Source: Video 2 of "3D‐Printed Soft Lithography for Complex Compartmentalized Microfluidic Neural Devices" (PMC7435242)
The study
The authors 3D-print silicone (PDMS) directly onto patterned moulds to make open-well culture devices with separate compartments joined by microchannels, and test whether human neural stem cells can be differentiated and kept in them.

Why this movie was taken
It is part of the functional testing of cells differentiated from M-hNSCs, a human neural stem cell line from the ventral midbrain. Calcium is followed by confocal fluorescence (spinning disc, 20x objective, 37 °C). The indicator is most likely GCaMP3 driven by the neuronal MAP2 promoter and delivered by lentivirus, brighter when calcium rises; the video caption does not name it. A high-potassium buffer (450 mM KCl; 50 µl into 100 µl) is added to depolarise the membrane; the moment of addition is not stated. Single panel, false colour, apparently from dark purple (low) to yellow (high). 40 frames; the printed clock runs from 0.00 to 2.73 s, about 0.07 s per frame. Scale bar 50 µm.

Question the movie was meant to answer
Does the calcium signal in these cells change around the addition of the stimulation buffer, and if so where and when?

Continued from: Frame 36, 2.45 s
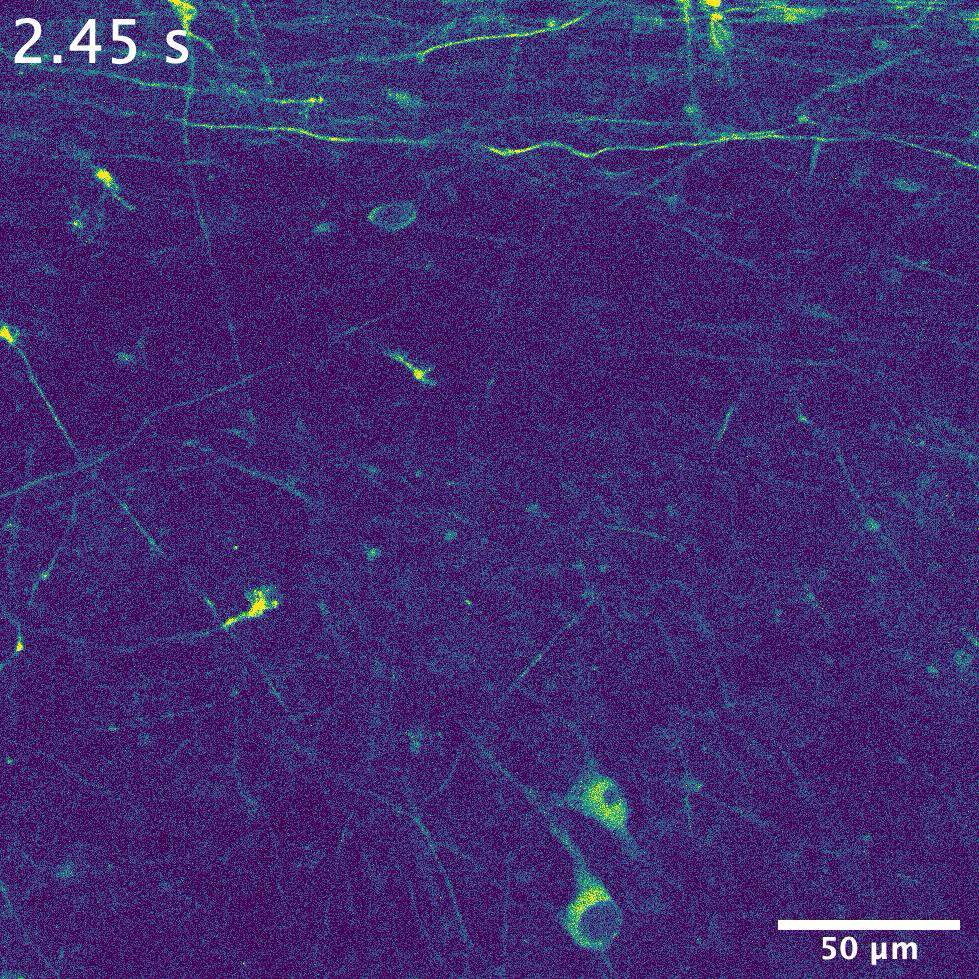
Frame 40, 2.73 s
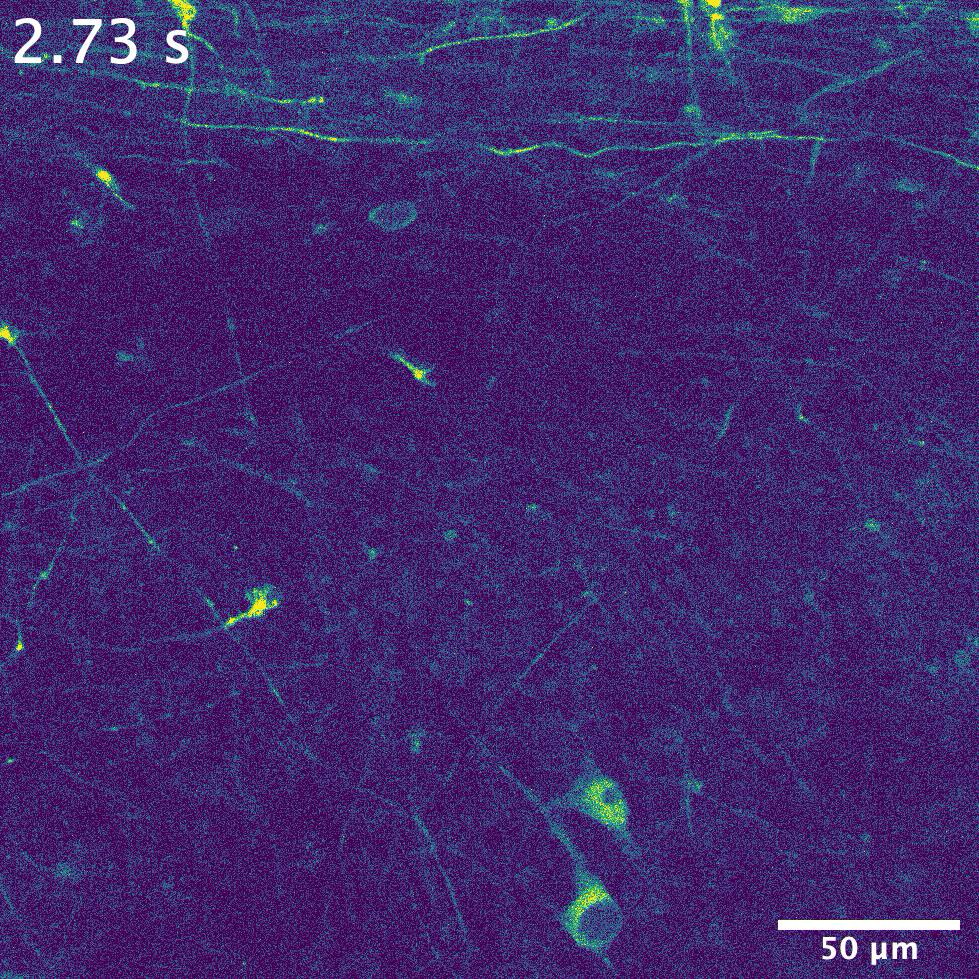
The responding network ends the movie only partly relaxed: no new cell is recruited and no bright cell body or swelling returns to baseline. The swollen body keeps its full signal and its mid-culture neighbour about four fifths of its peak rise. The far compact body is down to about three quarters and the 200 µm neurite to about two thirds, while many fine neurites keep half or less. Thin processes losing signal first fits faster extrusion, though slow focal drift would also remove the thinnest structures first. The straight neurite near the large somata weakens again, and the oval outline looks more evenly filled.

The second soma stays several times brighter than at rest and the multipolar soma about a third brighter, even though the static puncta near them have mostly regained their starting brightness. This favours a genuine, lasting calcium rise in both, on top of a passing focal shift; a remaining focal difference is still possible.

The signal does change, from about 0.63 s, sweeping from the large somata to the far side by about 1.4 s. The sudden soma signal, the mid-culture brightening near 0.9 s and the slow multipolar rise are the best candidates for potassium-evoked influx. Without an addition time, a vehicle control or recovery after washout, the movie suggests excitability but does not prove it.

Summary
This culture tests whether neural stem cell-derived neurons have acquired excitability: potassium should depolarise them, open voltage-gated calcium channels and brighten the indicator, probably GCaMP3. From 0.00 to 0.56 s one multipolar cell keeps a steady signal with few neurites visible. At 0.63 s a second soma with a long process and a neurite about 240 µm away appear. Brightening then sweeps the field at roughly 0.3-0.4 mm/s: mid-culture bodies and many fine neurites by 0.9-1.0 s, most far-side neurites by about 1.4 s. The multipolar soma lags, rising from about 1.0 s to a third above rest by 2.1 s. To 2.73 s some bodies stay bright, far-side structures decline partly and many fine neurites fade. Sustained calcium entry would explain the lasting signal, and extrusion the fading. However, static puncta dim from 0.63 s, by about a quarter around 1 s, and later largely recover, and structures sharpen and blur independently, so a passing focal shift, perhaps from liquid addition, probably contributes.

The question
Partly. The signal changes abruptly from 0.63 s, first in the second soma, its process and a distant neurite, then across mid-culture by 0.9-1.0 s and the far side by 1.4 s. The 0.00, 0.70 and 1.40 s frames show this sequence; 2.10 and 2.73 s show bodies persisting as neurites fade. The two large somata staying brighter than at rest after the puncta recover, and the mid-culture body brightening in place near 0.9 s, best support calcium entry. The ordered sweep fits potassium carried by flow, but a tilting focal plane could mimic it, and the distant neurite that lit first fits neither simply. Because the addition time is unknown and focus changes, the movie cannot establish that potassium caused the changes, or separate direct depolarisation from synaptic spread.

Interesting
1. The multipolar soma responds late and weakly, gaining about a third over a second, while the neighbouring soma brightens severalfold within 0.2 s. It may have fewer calcium channels, already raised calcium or later exposure to buffer. I am fairly sure of the difference, unsure of the cause; a changed optical section could add to both. Ionomycin would test the indicator's remaining range; patch clamp would test its channels.

2. The swollen body and large somata stay bright while many thin neurites lose half or more of their rise. Thin processes may clear calcium faster, or focus may have drifted; bleaching alone would not spare the bodies, but bright pixels near the top of the scale could hide partial decay. Confidence is low. Fast z-stacks with a calcium-insensitive red marker, at lower gain, would separate these.

3. Neurites on the far side run largely parallel, while those elsewhere cross at varied angles. I am moderately sure of the pattern. Bundling or guidance by a device edge could explain it, but the movie shows neither growth nor device walls. Neurite staining mapped to the device, compared with flat dishes, would test this.

